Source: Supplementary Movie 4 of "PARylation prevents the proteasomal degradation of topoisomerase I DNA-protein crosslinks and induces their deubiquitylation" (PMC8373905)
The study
The authors track single molecules of TOP1, an enzyme that cuts and rejoins DNA, in live human osteosarcoma U2OS cells. They compare cells given the TOP1-trapping drug camptothecin, the proteasome inhibitor bortezomib (BTZ), an inhibitor of the PAR-removing enzyme PARG, or combinations of these.

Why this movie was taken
It is the BTZ-alone condition (10 µM, 2 h; no camptothecin), one of a set that also includes untreated and DMSO-treated cells. Cells were transfected with a plasmid for human TOP1 fused to HaloTag, labelled with the fluorescent ligand Janelia Fluor 549. The single channel, shown in orange on black, reports TOP1-HaloTag; the paper analyses TOP1 in the nucleus. Imaging used a 100x oil objective with inclined laser illumination and an sCMOS camera. One panel, 500 frames, 230 by 230 pixels; the frame interval and scale are not given, and no clock or scale bar is visible in the frames supplied.

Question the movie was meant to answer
Does inhibiting the proteasome by itself change how many TOP1 molecules are seen or how they move?

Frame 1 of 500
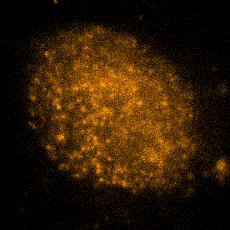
TOP1 relieves the twist that builds up in DNA ahead of RNA and DNA polymerases: it nicks one strand, holds the cut end through a tyrosine, lets the helix rotate, then reseals it. This covalent state normally lasts only briefly, and the enzyme otherwise alternates between diffusing through the nucleoplasm and binding chromatin. When the complex becomes trapped, as with camptothecin, the proteasome is one route for degrading the protein part so that the break can be repaired. Here the proteasome has been blocked for two hours with no trapping drug, so the movie asks whether crosslinks arising in ordinary metabolism, or TOP1 itself, build up enough to change the number or movement of molecules.

At the start, TOP1-HaloTag fills what is almost certainly one nucleus and is sparse around it. Between the discrete spots, best resolved along one flank, lies a dense haze, probably many overlapping, fast-moving or out-of-focus molecules. The broader, stronger patches inside may be nucleoli, where TOP1 is known to concentrate, but no nucleolar marker confirms this. The spots could be slow, chromatin-bound TOP1 or small clusters; one frame cannot separate bound from mobile molecules, nor show a crosslink. The isolated body outside the nucleus could be cytoplasmic TOP1 or trapped ligand.

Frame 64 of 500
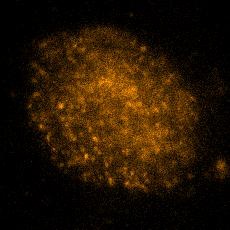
TOP1 behaves as two populations within a stable nucleus. More than half of the bright spots give up their places by frame 64, as expected if molecules diffuse, bind chromatin briefly and release, though bleaching and movement out of focus also remove spots. About a third, far more than chance overlap would give, hold signal at the same place throughout. Examples are one inside the left flank, one in the lower-left interior and one in the right half of the nucleus. Another site in the lower left gains its spot at about frame 17 and keeps it to frame 64. Such confinement fits TOP1 held on chromatin, which itself hardly moves, although a small cluster or repeated visits could look alike and a covalent crosslink cannot be inferred.

The broad central enrichment persists, with fixed spots inside it, so it probably reflects a compartment or dense chromatin region where TOP1 binds. The nuclear signal falls by about a quarter, most likely because the dye bleaches; with the proteasome inhibited, degradation is a poor explanation. The body outside the nucleus stays put, which favours trapped ligand or an aggregate over freely diffusing TOP1.

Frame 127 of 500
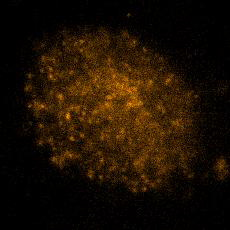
TOP1 keeps exchanging at many sites while others stay occupied. About half of the spots that stand out at frame 64 still have signal at their places at frame 127, well above chance, so turnover is incomplete. Sites held earlier now empty one by one: the lower-left site at about frame 75, the lower-left interior one near 100 and the one inside the left flank near 110. Others have taken up the same role, including two at the left margin, one of which lasts to about frame 122 and the other to frame 127, and a third farther inside the lower-left nucleus. That succession fits chromatin-bound TOP1 that leaves or bleaches and is replaced at other sites, rather than a pool that only accumulates. A small cluster near the lower nuclear margin shifts its shape within one region from about frame 106 to 117 and is lost by 127, so several molecules probably visit it.

The haze keeps weakening, and the enrichment toward the lower right flattens into it, while the central one survives. The central patch is therefore the better candidate for a real TOP1-rich compartment, possibly a nucleolus. Continued bleaching probably explains the overall loss, so spot counts here cannot show whether proteasome inhibition changed TOP1 abundance.

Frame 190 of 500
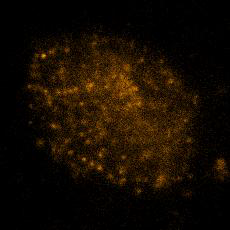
TOP1 shows a wide range of residence times. A site near the upper-left nuclear margin carries weak signal until, at about frame 145, its brightness jumps to nearly three times the earlier level within one or two frames and then stays almost exactly in place through frame 190. A sudden rise onto an already occupied site suggests that further TOP1 bound beside a molecule held there, so the spot may be more than one molecule. Another, inside the left flank, is bright from about frame 138 to 163, fades, and leaves only weak signal to about 180. Two left-margin and lower-left sites held from before frame 127 empty between about frames 135 and 140, while one in the upper-left interior lasts until about 184 and disappears within a few frames.

About a quarter of the spots bright at frame 127 keep signal throughout, against a few per cent by chance. Such confinement suggests chromatin-bound TOP1, but binding need not be covalent, so these sites are not evidence of crosslinks retained by proteasome inhibition.

The haze keeps weakening, probably through bleaching, so spots near the lower-left margin stand out more clearly without TOP1 necessarily binding more there. The central enrichment persists above this falling background, which strengthens the case for a stable TOP1-rich compartment.

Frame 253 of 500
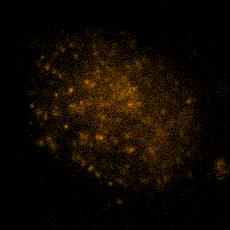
TOP1 molecules divide more clearly into quick visitors and long-held sites, and the long-held ones switch abruptly. The row along the lower-left margin disperses within about 10 to 20 frames of frame 190. The upper-left marginal site stays bright until about frame 251, then drops over two or three frames to roughly the weak level it had before frame 145. That pattern fits added TOP1 leaving, or its dye bleaching, while another molecule stays. A spot farther inside the upper left ends within a few frames near 243, after about 100 frames. A site inside the left flank, one at the lower-left edge and one at the left margin keep their places throughout.

Little net displacement fits TOP1 held on chromatin, which itself moves only slightly. Near-constant brightness followed by loss in a few frames is what one molecule, or very few, would give; release and bleaching look the same.

The central enrichment becomes fainter and less sharply bounded, and as it does, two neighbouring spots at its lower edge stand out. Both carry signal at steady positions throughout the interval, perhaps a local binding region. Falling haze makes such sites easier to see, so they do not show that proteasome inhibition has increased binding.

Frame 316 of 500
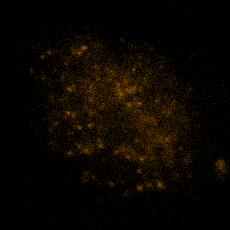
TOP1 mostly makes short visits to many sites, and the held-in-place population thins rather than builds up. Two of the brightest spots in the lower nucleus at frame 253 are gone by about 263, while a smaller one on the left, bound since about frame 220, is lost by about 276. Between about frames 284 and 316 a series of longer-held sites ends: two inside the left flank almost together near 285, one at the left margin near 294, one nearer the centre by about 307 and the lower-left edge site by about 316. Some of these had lasted 80 to 100 frames or more. Several vanish within one to three frames, which fits release or bleaching of a single molecule better than gradual dispersal of a cluster. New binding continues meanwhile, since a site in the lower nucleus is occupied from about frame 268 onward. The upper-left marginal site stays at its weaker level to the end of the interval.

The two neighbouring spots at the lower edge of the central enrichment hold steady, so this is probably a favoured region for TOP1 binding. The haze falls further and the left flank is sparser, consistent with bleaching depleting the visible pool.

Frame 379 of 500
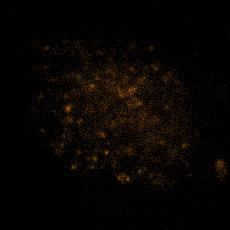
TOP1 turns over at most sites while several keep it locally held. Spots inside the left flank and lower nucleus are mostly replaced: only about four in ten still have signal at the same place 10 frames later, though this is well above chance. Near the left flank, frames 316 and 379 show bright spots at almost the same place, but the signal between them shifts and fades, so repeated visits are more likely than one molecule held throughout. The upper-left marginal site finally empties soon after frame 316.

New long stays begin as others end. A spot near the lower nuclear margin appears at about frame 348 and keeps its place and brightness through 379, and one at the lower-left margin stays from about 358. Another in the lower nucleus, occupied before frame 316, also holds. Each fits chromatin-bound TOP1.

The central enrichment now stands out as a brighter upper focus with a pair of spots below it, and a separate site to its left is steady from about frame 325. All keep nearly the same position and strength, which suggests TOP1 bound, or replaced, within a favoured nuclear region, possibly nucleolar. Elongated signals at frame 327 may be TOP1 moving during exposure or overlapping neighbours. The haze continues to fall, probably by bleaching.

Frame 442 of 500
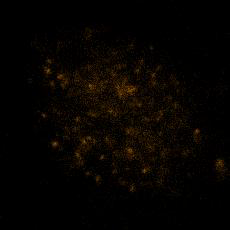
TOP1 continues to turn over at most sites, and the clearest events are sudden ends to long stays. The spot near the lower nuclear margin, held since about frame 348, keeps its brightness for about 90 frames and then vanishes from one frame to the next at 440. A neighbour in the lower nucleus, held even longer, fades out over roughly frames 436 to 439. The lower-left marginal spot lasts to about 398 and is gone by 401. One-frame loss is what release or bleaching of a single bound molecule would produce; since the two lower-nuclear losses are so close in time, local movement out of focus is also possible. The left-flank spot seen at frame 379 is largely lost by 389, and a column near the lower-left margin stands out at 431 but has dispersed by 442, when other spots line the upper-left margin.

Of the central foci, the upper keeps its strength while changing shape. The pair below it weakens to about half near frame 400 and stays faint, perhaps because some of the bound, labelled TOP1 was lost. The site to the left of the centre holds steady throughout. The haze thins further, most likely from bleaching. With the proteasome blocked, no accumulating immobile population is visible, though unlabelled or bleached TOP1 would go unseen.

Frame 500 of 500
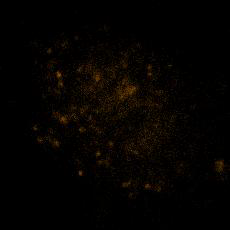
TOP1 ends the movie much as it began: most molecules make brief visits, with a minority held longer. The row along the upper-left margin at frame 442 is largely replaced by 452, and the bright spot at the right nuclear edge is gone by then. In contrast, a small spot in the upper-left interior appears at about frame 450, barely moves and is only a little weaker by 500, while one in the lower nucleus stays in place from about 460 to 494 and is gone within a few frames. Such confinement fits chromatin-bound TOP1, though not specifically a covalent crosslink.

The upper central focus survives while changing shape, consistent with TOP1 exchanging through a favoured, possibly nucleolar region. The site left of the centre keeps its place until about frame 493 and then fades; a second spot brightens a short distance away from about 485, while the first is still there, so this is a new neighbour rather than the same TOP1 shifting.

With the proteasome blocked, TOP1 remains largely dynamic, with no visible build-up of immobile molecules. Bleaching probably thins the labelled pool, so a modest change in number or mobility cannot be excluded from this cell.

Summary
TOP1 relaxes twisted DNA through brief cut-and-reseal cycles, moving between diffusion and chromatin binding. In this proteasome-inhibited nucleus, TOP1 begins as a dense haze with discrete spots (frame 1). Across most of the movie, just over half of the bright spots still have signal at their site 10 frames later and a little over a third after 60 frames, against about a tenth expected by chance. Short visits and stays of tens to hundreds of frames therefore coexist. Long stays often switch abruptly: one spot near the lower margin lasts from about frame 348 to 439 and vanishes in a single frame, and a site at the upper-left margin nearly triples in brightness at about 145, drops back at about 252 and empties near 320. These are probably one or a few chromatin-bound TOP1 molecules. A central enrichment sharpens into a few fixed foci; the lower pair weakens by half near frame 400, while the upper one persists to 500. The nuclear signal falls to about a tenth, most likely because the dye bleaches, since the DMSO cell fades even more. Long-held sites come and go but do not build up.

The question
Taken with its companion movies, this cell suggests that blocking the proteasome alone does little to TOP1 mobility. By the same measure of site persistence over 60 frames, about 37% of bright spots persist here, 34% in the DMSO cell and 27% in each of the untreated and pre-treatment cells. With camptothecin the figure is 76%, and with camptothecin plus BTZ it is 87%. TOP1 under BTZ alone thus resembles the controls and not the trapped state. This is one cell per condition, the frame intervals are not known to match (the untreated cell is sampled every second frame), and the small excess over the untreated cells is no larger than the spread among controls, so a modest rise in bound TOP1 is not excluded.

Molecule number is not settled. Similar numbers of bright spots stand out per frame in the BTZ and DMSO cells, but haze hides molecules early, bleaching removes them later, and transfection levels vary. In related work in HCT116 cells, a camptothecin-class drug cut TOP1 jump distances and lowered TOP1 number, and proteasome inhibition prevented the loss without restoring mobility (PMC10290057). Tracks from many cells per condition are needed.

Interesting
The central TOP1-rich region outlasts most individual spots, and part of it remains at frame 500. It could be a nucleolus, where TOP1 is enriched in many eukaryotes (PMC8661406). The DMSO cell also has bright, lasting patches, so this is not particular to BTZ. I am confident that it persists, but unsure of its identity. A nucleolar marker, photobleaching recovery and RNA polymerase I inhibition would test this.

Some sites hold signal far longer than their neighbours and end within one to three frames (such as frames 348 to 439). I am fairly confident that TOP1 is confined there, probably as single molecules, but not how it is held: stable non-covalent binding and catalytic complexes are both possible. The controls have long-held sites too. Time-lapse illumination to separate release from bleaching, and a catalytically inactive TOP1, would help.

A body outside the nucleus stays put and keeps over a quarter of its signal while the nucleus keeps about a tenth (frames 1 to 500). Trapped ligand is likely; an aggregate of TOP1-HaloTag, which proteasome inhibition might promote, is speculative. Ligand-only and untreated controls, plus ubiquitin, aggresome and lysosome markers, would distinguish them.

